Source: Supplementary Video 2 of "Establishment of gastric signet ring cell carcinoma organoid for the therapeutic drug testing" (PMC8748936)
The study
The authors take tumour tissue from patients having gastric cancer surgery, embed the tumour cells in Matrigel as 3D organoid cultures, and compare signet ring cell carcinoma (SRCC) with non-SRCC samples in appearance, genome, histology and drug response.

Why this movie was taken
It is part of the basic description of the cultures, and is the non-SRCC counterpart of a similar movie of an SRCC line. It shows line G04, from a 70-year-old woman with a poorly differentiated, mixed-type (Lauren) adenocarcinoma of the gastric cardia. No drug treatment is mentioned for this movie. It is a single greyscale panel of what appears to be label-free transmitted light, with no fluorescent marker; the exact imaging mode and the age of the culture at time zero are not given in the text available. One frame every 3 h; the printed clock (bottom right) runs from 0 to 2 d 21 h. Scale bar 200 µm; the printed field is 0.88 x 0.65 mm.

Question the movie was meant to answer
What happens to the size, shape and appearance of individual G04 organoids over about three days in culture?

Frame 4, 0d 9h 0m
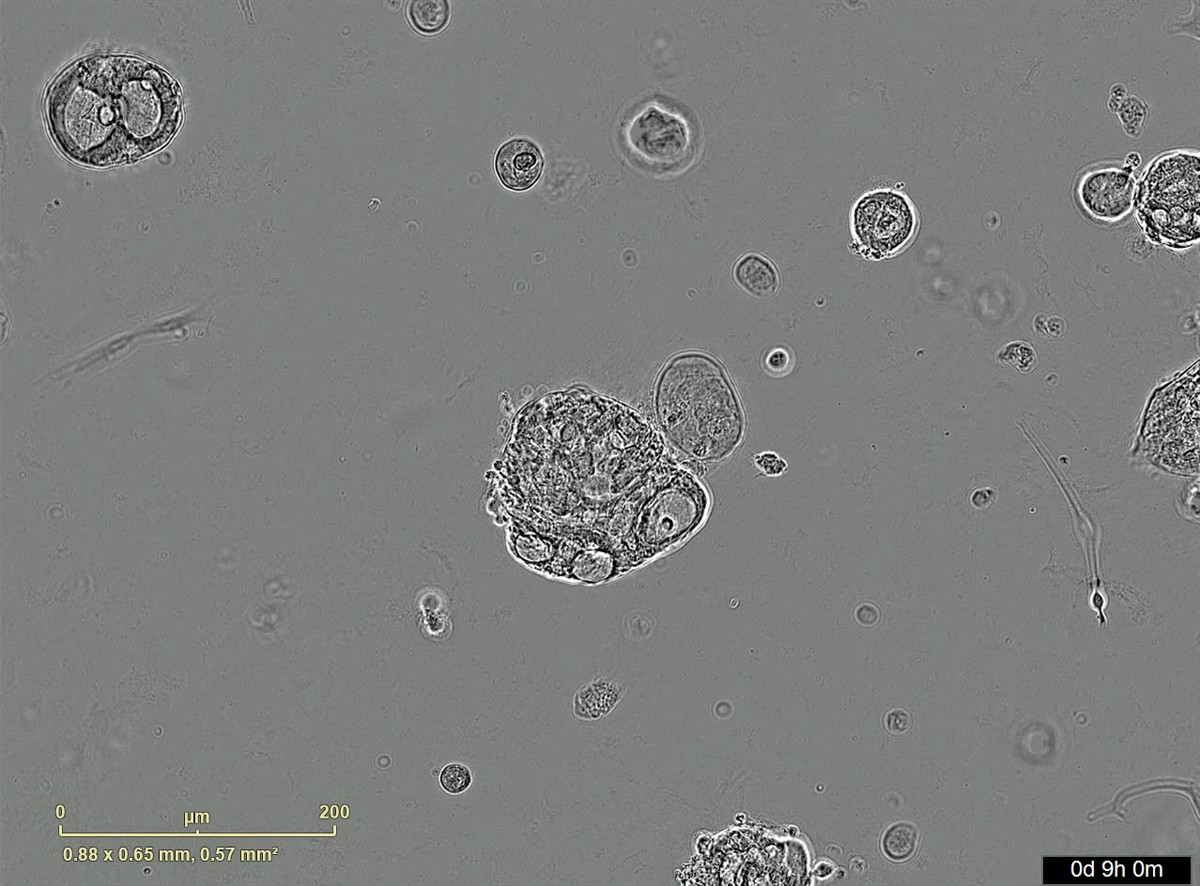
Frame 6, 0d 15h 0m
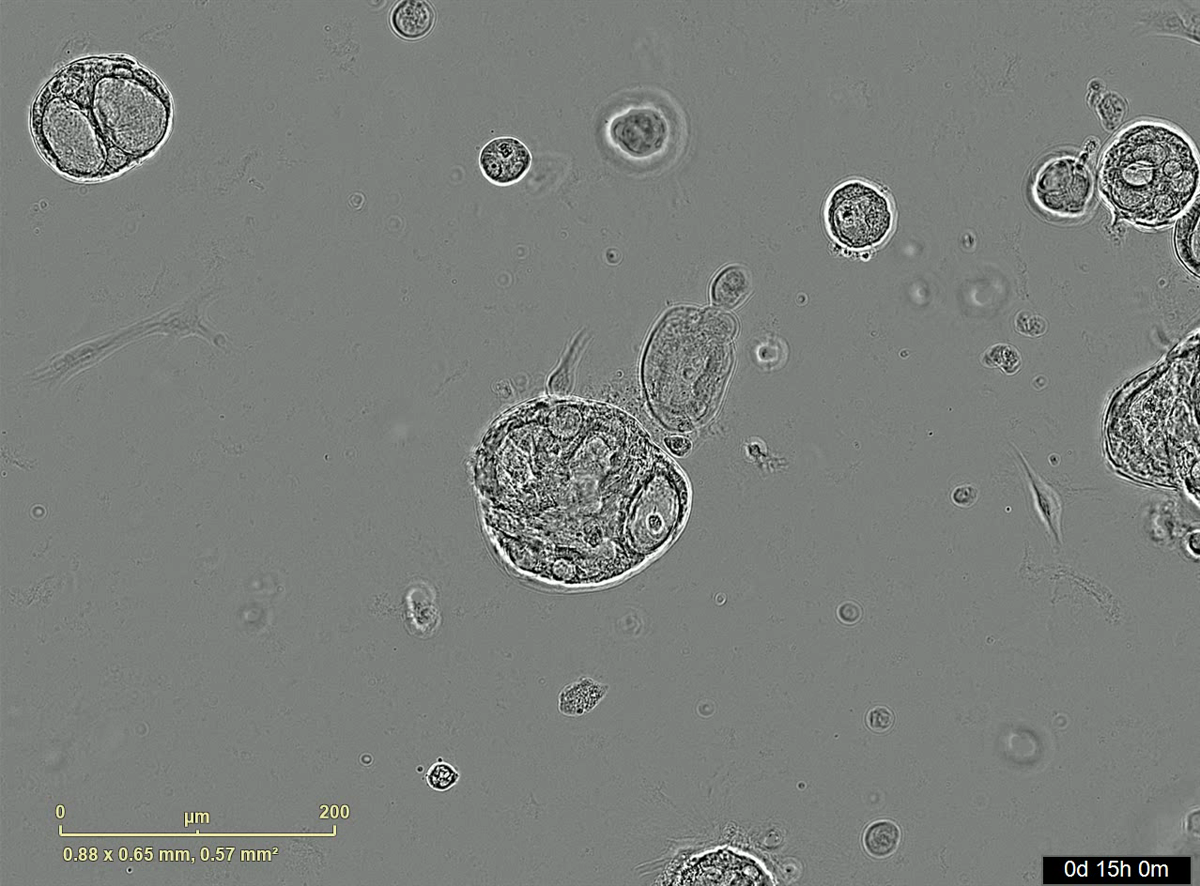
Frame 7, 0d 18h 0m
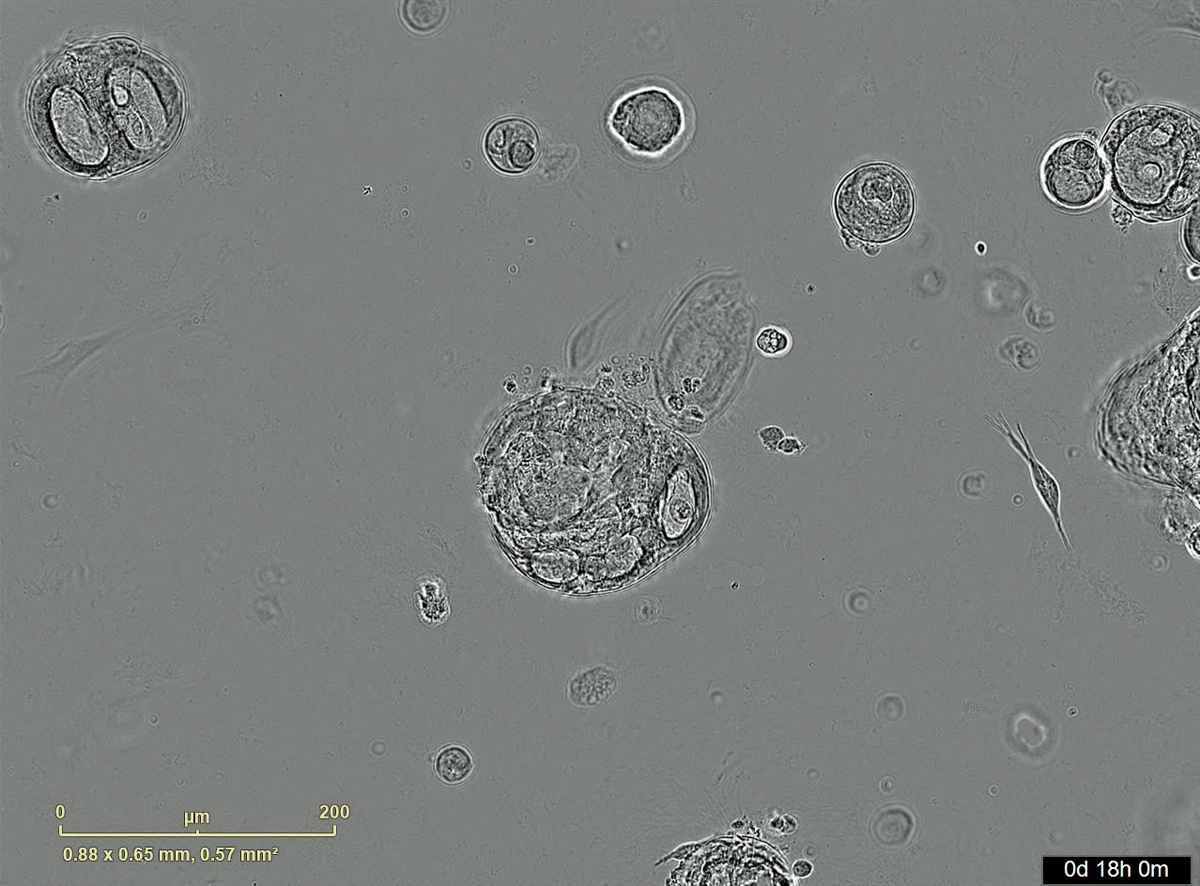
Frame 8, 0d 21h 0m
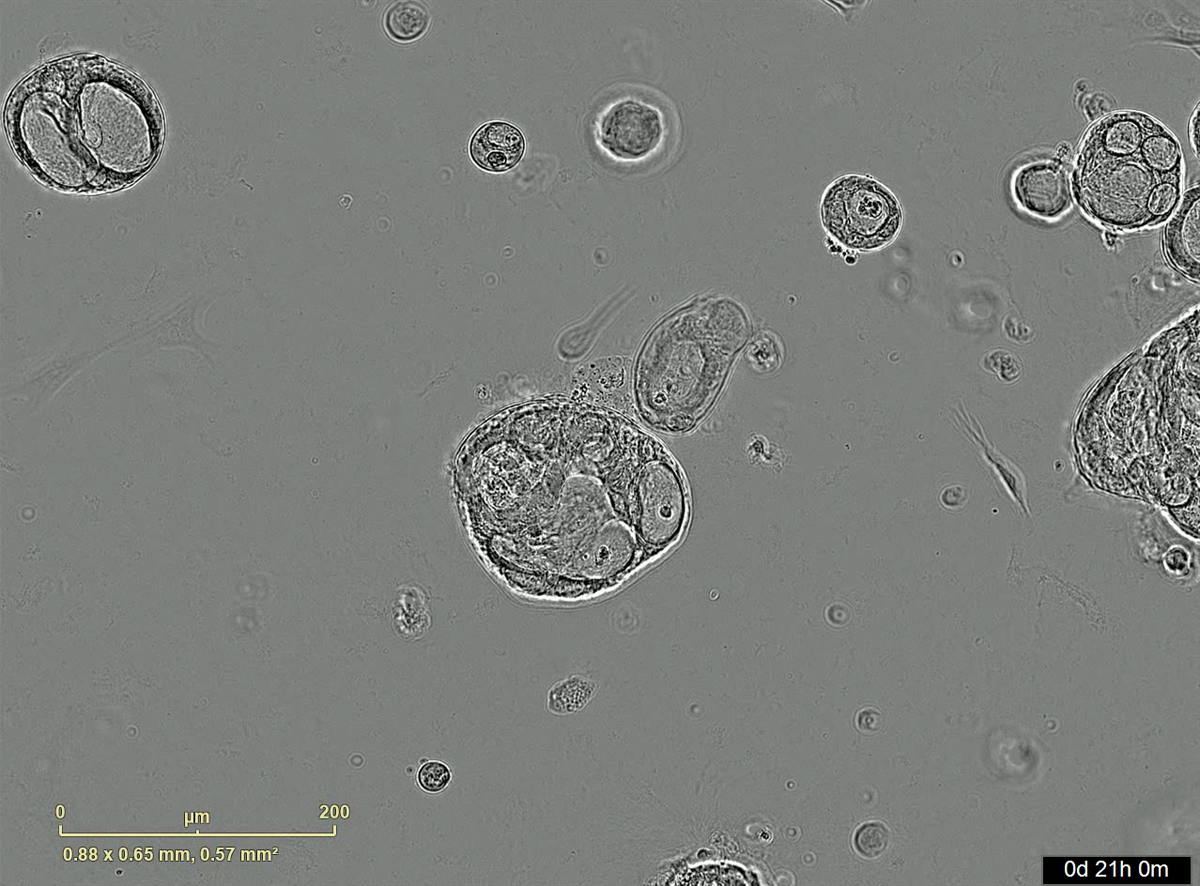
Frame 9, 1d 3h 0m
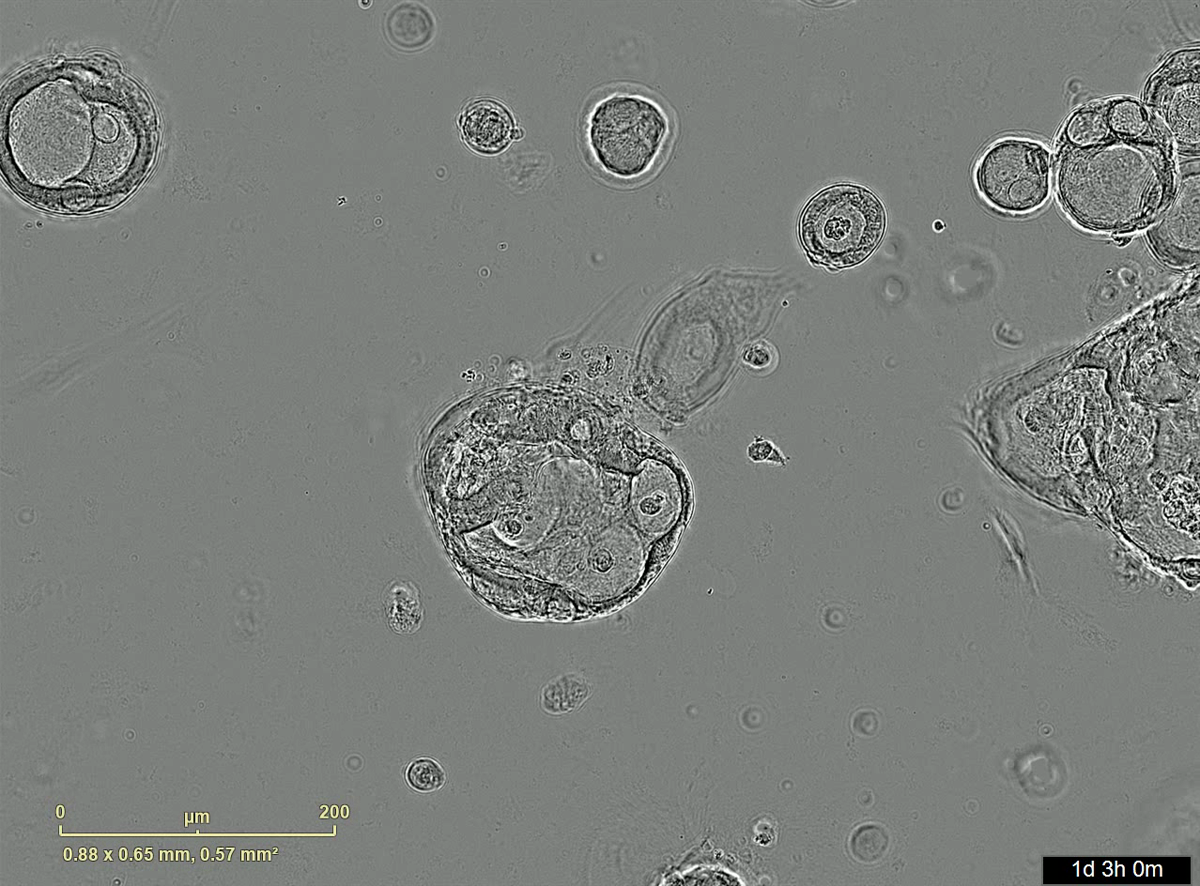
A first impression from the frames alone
Almost every early lumen holds its own compact body, and the bodies remain as markers of the merged chambers. Seen: the first ring-like space on the central organoid's flank (3-9 h) surrounds one body. A lower chamber opens with one body by 21 h, and by 1d 3h three chambers each hold a compact body. After the septa go, the bodies remain close to where those chambers were. The nearby sphere also opens as a ring of space around an inner clump. Inference: lumens may start around single shed or dying cells, so the number of bodies would record how many lumens merged. Another reading is that the early 'eye' figures are cell-in-cell (entosis-like) vacuoles that later open. The notes call the bodies shed cells but do not discuss this near one-to-one pairing with chambers.

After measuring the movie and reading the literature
Some early lumens hold one cell body; most none
In one stomach-cancer organoid three early fluid pockets each hold one dead-looking cell body, but most of the pockets counted across the two movies hold none, so the bodies do not record how many pockets merged.

The tests that would decide cause (a death reporter, a membrane label, 3D imaging) cannot be run on this label-free movie. What can be tested is the count, and it went against the claim. Of 20 early chambers counted by eye in two movies, 4 held one compact body, 2 held several, 13 held none and 1 was unclear. It was a convenience set with one reader.

The observation is real in one organoid. A ring of space surrounds one dark body on the central organoid's flank at 3 h and widens around it. By 1 d 3 h three compartments each hold one main body. A small sphere opens around one clump. The three bodies keep their arrangement to the end, with separations going from 73, 56 and 109 µm to 113, 50 and 141 µm.

The generalisation fails nearby. The top-left organoid opens two large chambers without a compact body and fuses them to a cyst that stays empty. All four chambers counted in the upper-right organoid lack one, as do three small pockets of the central organoid. The lower-right pocket shows none at frame 7, one frame before a body is visible. Extra bodies appear later, so bodies do not equal merged chambers. In the SRCC movie 4 of 6 chambers are without a body and 2 hold several.

Some evidence weakens my count. Smooth vesicle-like rings lie in several clear chambers, and I cannot exclude that one is a rounded cell. A texture score failed to separate the classes. Three body-containing small spheres or cysts were left out of the count.

The plainest account, inferred, is that lumens open, swell and fuse while dying or shed cells lie in some. G04's untreated annexin V signal is the highest of four lines, 39.8%, though the multi-body chambers occur in G06, at 18.1%. The nearest known work, in pancreatic cancer organoids, describes clear and dark microlumens together and tests the dark route with a caspase reporter. Fusion to one lumen is general. Entosis is unlikely given Y-27632 in the medium recipe, though its presence during filming is not stated.

The source paper, in the parts read, does not mention lumens opening, merging or their bodies. What is left is narrow: in 2 of 20 chambers a body is present when the space first appears, which could be a starting point or a cell shed into a lumen too thin to see.

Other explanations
(a) Every lumen starts around one dying cell and bodies count merged lumens. For: 2 chambers with a body at first opening. Against: 13 of 20 chambers without a compact body, 2 multi-body, bodies added later. As a general rule about 3%; for those 2 chambers about 20-30%.
(b) Entosis-like vacuoles that open. For: the frame 2-6 'eye'. Against: the medium recipe contains the ROCK inhibitor Y-27632 (presence during filming not stated), and entosis depends on ROCK and is inhibited by Y27632 (review); the flank chamber later joins the multicellular cyst. Not tested; no membrane is resolved. About 7%.
(c) Bodies hidden by focus, or vesicle-like rings that are really cells. Against: the top-left cyst stays empty through many focus changes. For: a check rings; small chambers were seen in few frames. Could change some of the 13 calls; restoring near one-to-one pairing is about 5% likely.
(d) Cells shed into lumens already open. For: lower-right pocket without a visible body at frame 7 and with one at frame 8 (1 chamber, two frames); more bodies later. Likely for some, part of the best explanation; it could also be a change of focal plane.

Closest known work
Nearest: PMC11269295 (opened by passages): pancreatic cancer organoids with clear microlumens (fluid intake, swelling, fusion) and dark ones full of cells or debris (caspase-positive death in place); 28% clear, 47% dark, 25% mixed of 57 organoids; later extrusion into the lumen. Same: both kinds in one culture, fusion, debris in cavities. Differs: murine, pancreatic, collagen, branched; a central population dies, not one cell per lumen. What is left as new: only that it is seen in human gastric cancer organoids, and that in 2 chambers one body is present at first opening. PMC12238380 (opened by passages): several lumens nucleate and fuse to one in MDCK cysts, pancreatic spheres and epiblasts; no body count in the passages read. PMC10907354 (opened by passages): entosis review. Abstracts only: PMC4632301 (apoptosis-dependent MDCK lumens), PMC9079111 (dead cells in intestinal organoid lumens). A search for one dying cell per separate lumen gave no match.

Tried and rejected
Local-RMS texture score per chamber: did not separate body from clear chambers, because walls and septa fall inside the ellipses. Automatic tracking of three bodies swapped targets after frame 11; replaced by hand-seeded refinement. Automatic body counts in merged cysts: gave wall hits in the upper-right cyst (2 at frame 11, 1 at frame 13), 1 tiny-dot hit in the SRCC clear cyst at frame 10, and missed the visible clump of the small sphere at frame 10 because the ellipse excluded it; used only as support for the empty top-left cyst. Line-wide annexin V as a predictor of bodies: does not hold across the two lines (a check against).

